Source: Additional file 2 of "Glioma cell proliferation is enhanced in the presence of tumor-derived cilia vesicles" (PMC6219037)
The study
The authors use piggyBac transgenesis to make human patient-derived glioblastoma cell lines that stably express GFP-tagged mouse Arl13b, a membrane-bound GTPase found in primary cilia. They film living cells in culture to follow their cilia.

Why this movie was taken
It is one of a set of time-lapse recordings of tagged cilia in proliferating cells. It shows clone D4, derived from the L0 line, growing attached to a glass-bottom dish at 37 °C and 5% CO2; no drug or ligand treatment is stated. Green is Arl13b:GFP, which marks cilia; DRAQ5 labels nuclei (the red channel, by inference from the frames). Single panel, widefield epifluorescence, 40× air objective. The caption gives one image every 5 min over 23.75 h, but the file has only about 75 frames, so it may be an excerpt or subsampled; real time per frame is unsure. No clock is printed. Scale bar 5 µm.

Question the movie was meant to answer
What happens to the nuclei and to the Arl13b:GFP signal over time in living glioblastoma cells?

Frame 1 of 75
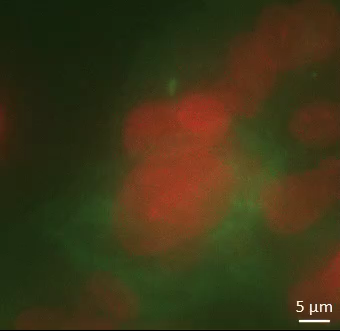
These glioblastoma cells, grown from a patient's tumour, carry Arl13b:GFP, so their primary cilia can be followed while they proliferate. A primary cilium is a single microtubule-based projection built on the mother centriole, which acts as its basal body. Arl13b is anchored in the ciliary membrane by a lipid and helps maintain the cilium and its signalling, including the Hedgehog pathway. Because centrioles also organise the spindle poles, dividing cells usually lose the cilium during mitosis and regrow it afterwards [PMC6391589]. Only about 8–25% of cells in patient-derived glioblastoma lines carry a cilium at any moment, although most can give rise to ciliated progeny [PMC4872766]. The recording can show how one such cell handles this cycle by tracking Arl13b:GFP alongside DRAQ5-stained DNA.

At the start, the cells are crowded and probably partly stacked, since their nuclei overlap in a central cluster. The nuclei have rounded interphase-like outlines, and none shows a clear metaphase plate or separating chromatids, although the out-of-focus light could hide condensed chromatin. One short Arl13b-positive rod, roughly 2–3 µm long, stands just beside the upper nuclei of the cluster and is most likely a cilium; its owner is uncertain. A fainter punctum near the neighbouring nuclei could be a short cilium, one seen end-on, or a vesicle. Much of the Arl13b:GFP is diffuse around the large central nuclei, probably a non-ciliary pool in membranes and cytoplasm, as often happens when the protein is overexpressed.

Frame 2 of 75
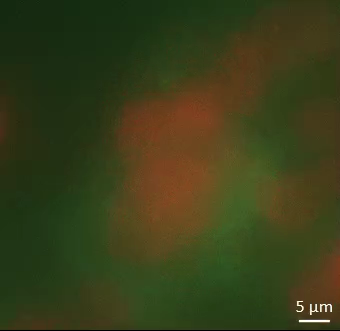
The cells show no biological change that can be confirmed over this interval. All the nuclei lose their sharp edges together while the cluster keeps its arrangement, which points to a focus shift; nuclear envelope breakdown would strike single cells, at different times. The Arl13b-positive rod beside the upper nuclei fades to a faint smudge at nearly the same place, so the cilium is probably still there but out of the focal plane. Cells can resorb or shed a cilium, but this blur cannot show either, and the fainter punctum is lost in the same way.

The diffuse Arl13b:GFP looks stronger relative to DRAQ5, most clearly between the central nuclei and their neighbours. Blurred light from cells above or below could account for that, so it is not evidence of new synthesis or of Arl13b leaving the cilium.

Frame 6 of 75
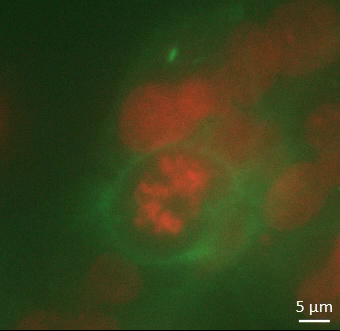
The large central cell enters mitosis. Its DRAQ5-stained chromatin first turns granular inside a smooth oval nucleus, then condenses into thick clumps with no nuclear outline and a DNA-poor gap among them. This fits prophase passing into prometaphase: Cdk1-cyclin B activity and condensins probably compact the chromosomes and the envelope has probably broken down, letting spindle microtubules reach them. The gap may mark the forming spindle, which is unlabelled. Arl13b:GFP now outlines a rounder rim around the chromosomes, consistent with mitotic rounding and a plasma-membrane pool, though neighbours may contribute.

Two small Arl13b puncta appeared beside this nucleus just before condensation became obvious and are no longer distinct. They could be ciliary remnants near the centrosomes or vesicles; resorption, shedding and focal drift cannot be separated.

The rod by the upper nuclei returns, confirming that its earlier fading was defocus. It changes angle and lies near a fainter rod, while those nuclei stay interphase-like, so it probably belongs to a non-dividing cell.

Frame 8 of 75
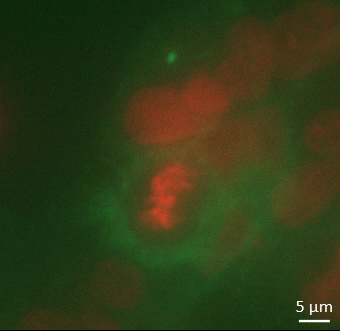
The dividing cell gathers its chromosomes toward the spindle equator, moving from prometaphase to a nearly formed metaphase plate. The DRAQ5-stained clumps first draw together while keeping their DNA-poor gap, then collapse into a ragged bar about 10 µm long. Kinetochore-microtubule attachments, motors such as CENP-E and chromokinesins probably drive this congression. Closure of the gap fits the known prometaphase ring of chromosomes around a young spindle, although the plate turning edge-on could contribute. The uneven edges suggest incomplete alignment, which would keep the spindle checkpoint active. The bar's orientation predicts an unlabelled spindle across it, roughly parallel to the dish.

The Arl13b:GFP rim moves inward, its brightest part going from about 11 to 9–10 µm from the chromosomes' centre, and begins to thicken from a thin line toward a granular band. The cell is therefore probably still rounding, while internal membranes are squeezed into a shell around a clear spindle region that excludes most of them. No distinct cilium-like punctum marks either expected pole, but blur could hide a remnant. The cilium beside the non-dividing nuclei turns, then looks shorter, more likely from tilt or defocus than resorption.

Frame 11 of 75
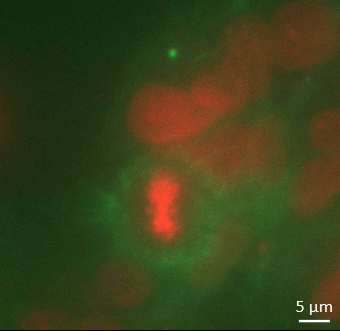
The dividing cell completes most of its chromosome alignment and now holds a compact metaphase plate. The DRAQ5-stained bar is still kinked and frayed for the first two intervals, then becomes straighter, brighter and smoother-edged, about 11 µm long, with no separation into two sets. Chromosomes probably shuffle along kinetochore microtubules until sister kinetochores attach to opposite poles, while polar ejection forces push their arms toward the equator. The bar also swings slightly upright, so spindle rotation or a more edge-on view may add to its brightness. The cell is probably satisfying the spindle checkpoint; cohesin evidently still holds the sisters together.

Arl13b:GFP stays at the rounded periphery, and no distinct cilium marks either expected spindle pole. Near the non-dividing upper nuclei, the bright cilium shortens to a dot but stays bright, which favours tilting toward end-on over resorption. The thin rod beside it persists, probably a second cilium.

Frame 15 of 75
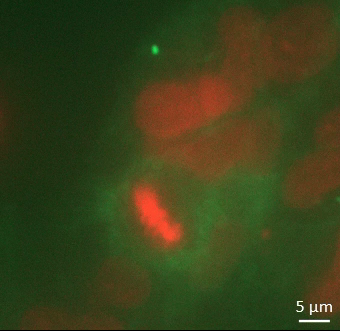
The dividing cell stays in metaphase and turns its spindle. Its DRAQ5-stained plate, still about 11 µm long and unseparated, swings roughly 35° within the rounded cell, slowly at first and then faster over the last two intervals. Since the plate normally lies across the spindle, the unlabelled spindle probably turns with it. In other animal cells, cortical NuMA-LGN and dynein pull on astral microtubules to set the division axis; that may be happening here, but rolling of the whole cell is possible.

The smooth plate described earlier did not last: chromatin bulges from its sides before it compacts again, so alignment was probably unfinished and the spindle checkpoint may still be on. Sister separation has not begun.

Arl13b:GFP still surrounds the cell without a distinct cilium at either expected pole. The bright cilium near the upper nuclei shifts about 3 µm away from them and looks slightly elongated again, supporting tilt over resorption. The thinner one shrinks to a dot for three frames, then lengthens into a very faint streak, which fits tilting toward and away from end-on better than shortening.

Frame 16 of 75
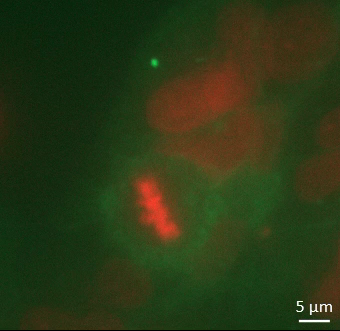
The dividing cell remains in metaphase, with its sister chromatids still held together, and its spindle partly reverses the last turn. The DRAQ5-stained plate stays a single bar about 11 µm long, but swings back by roughly 10° while moving about 1 µm toward the upper nuclei. The spindle is therefore probably rocking about a preferred axis, perhaps under opposing pulls on its astral microtubules, rather than turning steadily one way; rolling or tilting of the whole cell could look similar. The plate's outline is rougher, with a clump of chromatin bulging from one flank. This could be chromosome arms extending toward a pole or chromosomes oscillating on their kinetochore microtubules. If any kinetochores there lack proper attachment, the spindle checkpoint would continue to restrain APC/C-Cdc20 and delay separase activation, but attachment is not visible.

Arl13b:GFP still outlines a rounded cell and shows no distinct cilium at either expected pole. Near the upper nuclei, the bright cilium moves back toward them and stays dot-like, probably viewed nearly end-on. The thin rod is clearer again, so tilt or defocus explains its earlier dimming better than resorption.

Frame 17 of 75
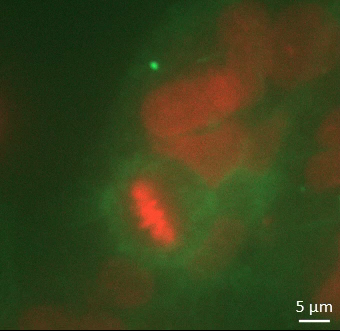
The dividing cell is still in metaphase, and its spindle has almost stopped turning. The DRAQ5-stained plate remains a single bar about 11–12 µm long, keeps nearly the same angle and shifts only about 1 µm with the cell. The clump that bulged from one flank is smaller, leaving short teeth along both sides. These are probably chromosome arms or small oscillations about the equator, so alignment may be improving, although sharper focus could also change the outline. With no gap between sister sets, cohesin has not yet been cleaved along the chromosomes.

The interphase nucleus next to the dividing cell tapers into a wedge between it and a neighbouring cell. Rounded mitotic cells are stiff in other systems, so this one may be pressing on that nucleus, but crowding alone could shape it.

The bright cilium stays compact, and the thin rod persists near the upper nuclei, further favouring tilt or defocus for its earlier dimming. A faint Arl13b punctum by the nuclei farther from the division could be a cilium or vesicle.

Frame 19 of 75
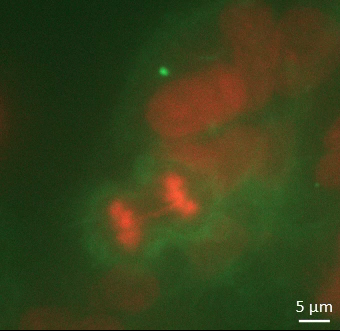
The dividing cell enters anaphase and pulls its chromosome sets apart. APC/C-Cdc20 has probably escaped checkpoint restraint, letting separase cleave cohesin. The single DRAQ5-stained plate first splits into two sets about 5 µm apart, still joined in places, then into compact bars about 10 µm apart. They separate perpendicular to the former plate, supporting the predicted spindle axis. Shortening kinetochore microtubules and spindle elongation probably both contribute. At one image per 5 min the sets part at about 1 µm/min; human RPE-1 spindles elongate at about 2.4 µm/min just after anaphase onset [PMC8098747], so that interval is plausible and a much longer one would be unusually slow.

A thin DRAQ5-positive strand still links the sets, so segregation is incomplete at this point. This chromatin bridge could be entangled sister DNA awaiting topoisomerase II, a dicentric chromosome, or a stretched, misattached chromatid; it may yet resolve.

The Arl13b:GFP outline lengthens along the spindle axis and pinches in on both sides between the sets, an early cleavage furrow probably driven by RhoA and actomyosin. No distinct cilium marks either pole, whereas the bright cilium and thin rod near the upper interphase nuclei persist.

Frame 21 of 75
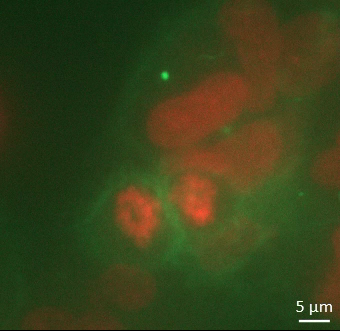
The dividing cell passes from late anaphase into telophase and cytokinesis. Its two DRAQ5-stained sets stop moving apart, staying about 10 µm from each other, and broaden from narrow bars into rougher masses. One becomes a ring, probably the known telophase torus of chromosomes around a polar axis, now tilted into view. Falling Cdk1 activity probably allows envelope reassembly and, later, decondensation, though tilt also widens the masses.

The furrow deepens, and an Arl13b:GFP-rich line, first bright on one side of the waist, then spans the gap between the sets. It probably marks the two daughters' membranes pressed together edge-on after actomyosin constriction; abscission cannot be judged. The chromatin bridge is no longer distinct, so it may have resolved, broken, thinned or left focus.

No distinct cilium appears in either daughter. The bright cilium and thin rod near the upper interphase nuclei persist, while the punctum beside the farther nuclei shifts about 3 µm.

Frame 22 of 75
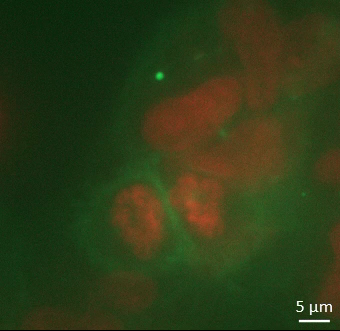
The two daughters are rebuilding their nuclei in telophase. Both DRAQ5-stained masses swell together, the ring-shaped one from roughly 7 × 10 to 8.5 × 12 µm, while their chromatin dims and loosens into coarse clumps. Their centres stay about 10 µm apart, so this is expansion in place. Loss of Cdk1 phosphorylation, envelope resealing and nuclear import probably drive it; because both enlarge at once and keep visible texture, tilt or blur alone is a weaker explanation. The ring's hole is partly filling, and the sister mass now has a similar DNA-poor hollow, which supports the telophase-torus reading.

A faint, diffuse Arl13b spot appears in that hollow. In telophase the hole of the torus faces the former spindle pole, so the spot may be membrane gathering around this daughter's centrosome, such as recycling endosomes, Golgi or a ciliary remnant. The ring-shaped daughter shows no matching spot, and neither has a distinct cilium.

The Arl13b:GFP line between the daughters becomes straighter and narrower, consistent with two membranes pressed flat along their contact. No chromatin crosses it in focus, but a thin bridge or midbody could be hidden. The bright cilium moves about 1 µm along with the nearby interphase nucleus, and a small Arl13b spot persists between two interphase nuclei, perhaps another cilium or a vesicle.

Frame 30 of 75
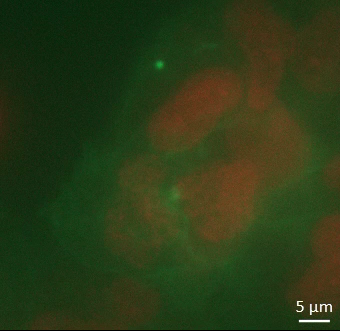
The daughters leave telophase and re-enter interphase. Their DRAQ5-stained chromatin loosens from coarse clumps to fine grain, fastest at first, while both nuclei grow to roughly 12–13 µm across and one becomes lobed. Nuclear import and decondensation probably drive this, diluting the DNA signal. One daughter looks brighter mainly because about half of its nucleus comes to overlap another cell's nucleus, so their DNA signals add. The fainter daughter flattens again too, its Arl13b:GFP-outlined edge advancing several micrometres into angular protrusions, presumably as adhesions re-form.

In the brighter daughter, the diffuse Arl13b spot in the DNA-poor hollow sharpens, then closes a gap of about 4 µm to the sister contact. It may be endosomes or Golgi membrane around the centrosome. Centrioles often travel along the new nuclear envelope toward the intercellular bridge at this stage in other cells, although abscission does not require it [PMC2893098]. It is not a clear new cilium. The membrane contact bends and fades, but abscission cannot be judged.

The bright cilium briefly lengthens into a rod before looking dot-like again, supporting tilt.

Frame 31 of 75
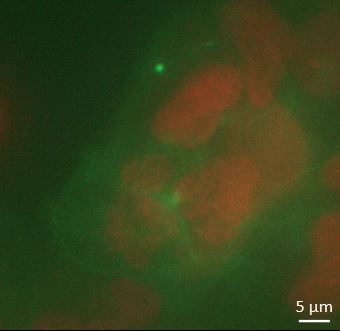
The daughters stay in early interphase, and the main change is at their contact. The Arl13b-rich patch, until now a compact spot beside one daughter's nucleus, spreads about 3–4 µm toward the sister, reaching the notch between the lobes of the sister's nucleus. Endosomes or Golgi membrane may be gathering on both sides of the contact, as happens in other dividing cells when vesicles are delivered to the intercellular bridge. Sharper focus this time could also reveal membrane that was already there. The patch is too broad and diffuse to call a new cilium, and without a midbody marker abscission still cannot be judged.

The fainter daughter's nucleus remains lobed, and its Arl13b:GFP edge looks smoother without advancing further, so spreading may have paused. The membrane contact is visible again below the patch, which makes defocus the likelier reason for its earlier fading.

The bright cilium stays dot-like, while the thin rod shows a curved tail, consistent with a flexible cilium lying nearly flat.

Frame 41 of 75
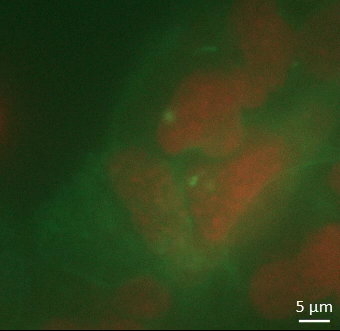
One daughter may be starting to rebuild a primary cilium. The broad Arl13b patch at the sister contact contracts within the first couple of intervals, leaving the compact spot that this daughter has carried since telophase. By the end it is sharp and slightly elongated, about 2 µm long, beside the nucleus on its own side of the contact. Membrane may be gathering at its mother centriole to sheathe a short axoneme; a vesicle cluster remains possible without a basal-body marker. A second, fainter punctum comes into view over the last few frames, about 2.5–3 µm from the first, deeper over the same nucleus; it could be a vesicle or membrane at another centriole. The earlier spread toward the sister did not last, which weakens the idea of delivery to the intercellular bridge. The sister shows no distinct cilium; in cultured cells, the daughter inheriting the older centriole often reciliates first [PMC3491994].

The sister's nucleus loses its deep lobes, and both nuclei taper along their contact as the daughters settle.

The bright cilium, steady at first, travels about 8 µm to the edge of the adjacent interphase nucleus, which reshapes and gains an indentation. Centrosome movement or cell shifting could carry it; its dimming and broadening suggest defocus. The thin rod persists.

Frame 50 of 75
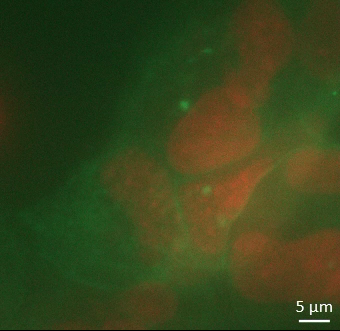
The daughter suspected of rebuilding a cilium now carries two distinct Arl13b puncta, which separate across its nucleus. They stay about 3 µm apart at first, then reach nearly 6 µm, mostly late, as the second heads for the far nuclear edge. The first briefly shows a faint tail, reaching about 3 µm from its centre and seen again slightly shorter and tilted two frames later, before it looks round once more. A short, flexible cilium tipping in and out of the focal plane would do this, although a membrane tubule pulled from a vesicle would too. Centrioles roam along the nuclear envelope in newborn daughters of other cells [PMC2893098], so the second punctum may be membrane at a separating centriole, or simply a vesicle. The sister still shows no distinct cilium.

Neighbouring nuclei close in on this daughter, whose nucleus becomes a concave-sided wedge, probably moulded by crowding. The upper nucleus smooths into an oval, so its indentation was reversible.

The bright cilium beside it sharpens and brightens again, confirming that its earlier dimming was defocus. The thin rod persists, while the punctum by the farther nuclei jumps several micrometres early, then slows.

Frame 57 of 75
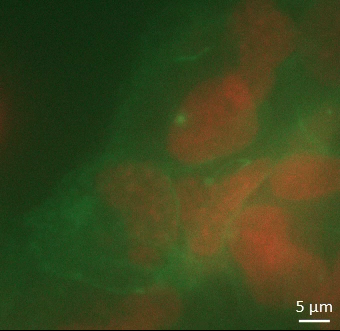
The daughter with two Arl13b puncta still shows no clear cilium. The puncta first sharpen and approach to about 4 µm, reversing the separation in the last note, then move about 7 µm apart as one reaches the cell border. Roaming G1 centrioles or endosomes could behave this way; back-and-forth movement does not distinguish them. The border punctum then becomes diffuse and is lost, while the other dims in a deepening nuclear notch. Defocus is likelier than disassembly, though vesicle dispersal is possible.

A curved Arl13b-positive line appears late between this daughter and the upper nucleus; it could be a cilium lying flat or a membrane fold. The sister gains only a diffuse patch, perhaps Golgi or endosomes, and its nucleus forms a small basal lobe.

The neighbouring nucleus advances about 4 µm, probably squeezing the daughter's nucleus further. The bright cilium persists at the upper nucleus's edge. The thin rod looks longer, about 5 µm, and continuous; lying flatter in focus explains this as well as growth.

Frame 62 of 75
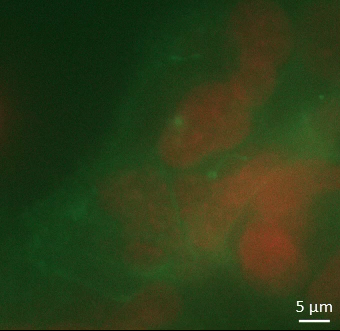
The neighbouring interphase cells are still sliding over one another, and no new division is visible. Beside the narrowed daughter, two overlapping nuclei shift until their shared area becomes a smooth, rounded region about 9 µm across, most distinct late. Its stronger DRAQ5 signal is probably the summed DNA of stacked nuclei; one condensing or shrinking nucleus is possible, but no chromosome clumps appear. The oval nucleus above also moves into overlap with this group, so crowding continues.

The daughter's Arl13b punctum in the nuclear notch sharpens again, favouring defocus over disassembly for its earlier dimming. The curved Arl13b line persists and now clearly meets it, together spanning 7 and later 6 µm. This strengthens the case for a cilium lying flat, the punctum perhaps its base or tip, but a membrane fold passing a vesicle would look similar. The sister keeps only its diffuse patch. A DNA-poor groove now marks off its small basal lobe, about 4 µm thick; this is probably a nuclear lobe, though a micronucleus left by the anaphase bridge would look alike.

The upper nucleus slides about 1–2 µm so that the bright cilium overlies it, while the thin rod persists, beaded at one end.

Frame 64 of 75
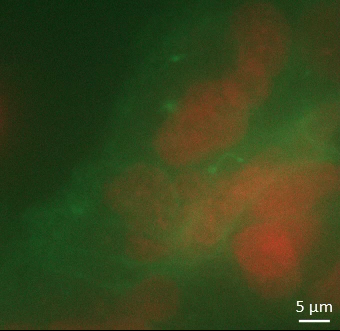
The daughter's suspected cilium now looks more convincing, because the curved Arl13b:GFP line joins the punctum in the nuclear notch to a second, smaller swelling in one continuous arc. The arc dims slightly before sharpening and bending more, with its ends about 5 µm apart. This fits a flexible cilium passing through the focal plane, possibly with Arl13b-rich membrane swelling at its tip. A membrane tubule linking two vesicles remains possible without an axoneme or basal-body marker, and ownership is still uncertain.

The bright cilium moves about 3 µm, mostly in the last interval, from over the upper nucleus to just beyond its edge. The nucleus shifts much less, so the centrosome or cilium probably moved independently. The thin rod shortens from about 5 to 2 µm; tilt is likelier than resorption given its earlier recoveries, but loss of its distal segment cannot be excluded.

The brightest DRAQ5 region changes shape as the crowded nuclei slide, without chromosome clumps, which supports stacking over condensation.

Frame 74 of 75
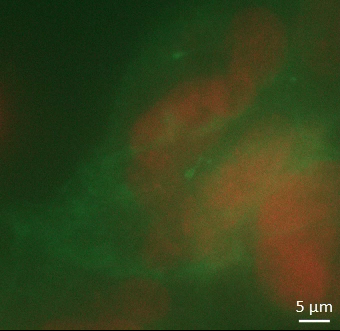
The stacked interphase cells slide apart, and no new division begins. The rounded, strongly DRAQ5-stained area dims early as its overlapping nuclei become offset, exposing separate curved outlines, and the group then moves several micrometres away from the daughters. This confirms that summed DNA from stacking caused the brightness, since a condensing nucleus would not disperse this way. Meanwhile the sister's nucleus slips toward and partly under the upper nucleus, probably through cell migration and crowding.

The bright cilium crosses back over the upper nucleus, then gives way to diffuse Arl13b patches within a DNA-poor groove there. Defocus is plausible given its earlier recoveries, but this time the nucleus stays fairly sharp, so resorption or membrane redistribution cannot be excluded.

The daughter's suspected cilium stays beside its nucleus, but the arc is now beaded, spans about 4 µm and has a larger swelling at one end. Bending or tilt fits, yet the beads keep a vesicle-bearing membrane tubule possible. The thin rod persists.

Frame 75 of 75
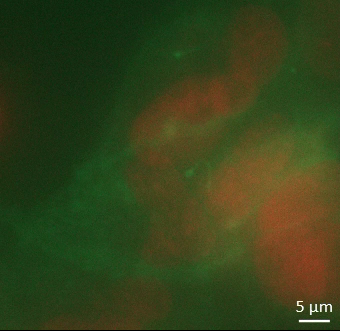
The cells end the recording in interphase, still shifting in their crowded layer, and no second division is visible. The neighbouring nucleus that pressed on the narrowed daughter now has a distinct rounded edge about 3–4 µm further from that daughter, so their overlap has probably eased. Sharper focus could explain part of this.

The daughter's suspected cilium keeps its bright swelling, and its thin arc now curls over into a hook that ends in a bead. It can be traced for about 7 µm, against roughly 4 µm just before, so its earlier apparent shortening was probably bending or tilt rather than retraction. A flexible cilium and a membrane tubule both still fit, and part of the hook could be a nearby membrane edge.

The thin rod regains a faint tail and spans about 4 µm, which favours tilt over lasting loss of its distal segment. In the upper nucleus's groove, the diffuse Arl13b patch gathers into a rounder spot. This is consistent with the bright cilium persisting out of focus, but does not prove it. Overall, the dividing cell showed no distinct cilium at either pole, while interphase neighbours kept theirs. Reciliation after division remains unproven without a basal-body or axoneme marker.

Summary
Primary cilia grow from the mother centriole, and centrioles also serve spindle poles, so division and ciliation compete for the same structures. In these glioblastoma cells, one cell condenses its chromosomes by frame 6, congresses them by frame 8 and holds a metaphase plate at frames 11–17. The plate turns about 35° by frame 15, then swings back about 10°. Sisters separate between frames 17 and 19 as a furrow pinches in from both sides, the furrow closes by frame 21, and both nuclei re-expand from frame 22 to 30. Condensation to anaphase takes about 13 intervals, probably about 65 min. Companion recordings of this clone store one frame per 5 min, and the chromosomes then part at a plausible 1 µm/min. The file therefore probably covers about 6 h of the stated 23.75 h.

Arl13b:GFP forms a granular shell around the clear spindle region, then lines the new daughter contact. One daughter carries an Arl13b spot from frame 22 onward. It is compact by frame 41, briefly tailed around frames 45–47, and joined to a curved line from about frame 58. Interphase neighbours keep their cilium-like signals through most of the recording, with repeated losses and returns mainly explained by tilt and focus. No second division begins.

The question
The movie answers this partly. It is clear for the nuclei: one divides into two (frames 6–30), while the others stay in interphase, sliding, overlapping and deforming.

For Arl13b:GFP, interphase cells retain rod- or dot-like signals (frames 1, 15, 22, 50), whereas the dividing cell shows no distinct cilium at either expected pole (frames 8–19). Two small puncta beside its nucleus vanish around condensation (frame 6), which permits resorption or shedding but shows neither. One daughter may reciliate (frames 22–75): its spot persists and ends in a thin, bending, 4–8 µm line, but vesicles and a membrane tubule could look the same. One division, one focal plane, and no centriole or axoneme marker prevent a firm conclusion. The bright cilium's fate at the end is also uncertain.

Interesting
1. The daughters differ in Arl13b: one gains a persistent spot in its telophase nucleus's hollow and later an arc, while its sister shows only a diffuse patch (frames 22–75). The older mother centriole may support earlier ciliation, as in other cells [PMC3491994]. Confidence is high for the difference in this plane and low for the cause, because focus or vesicles could explain it. Z-stacks with a centriole-age marker such as centrin1-Dendra2, followed by acetylated tubulin staining, would test it over many divisions.

2. A thin DRAQ5 strand joins the separating chromosomes at frame 19 and is indistinct by frame 21. Entangled sister DNA, a dicentric chromosome or a misattached chromatid could cause it. Around frames 60–64 a groove marks off a small basal lobe in one daughter's nucleus, which might or might not be related. Confidence is moderate for the bridge and low for its cause, resolution or any link to the lobe. Faster three-dimensional imaging with H2B and kinetochore markers, then PICH and telomere labelling, would help.

3. The metaphase plate turns and partly turns back before anaphase (frames 11–17), then its sisters separate across the final angle. Cortical forces may rock the spindle into place, or the cell may roll. Confidence is high for turning and low for mechanism. Imaging tubulin and the cortex while disrupting LGN or dynein would separate them.

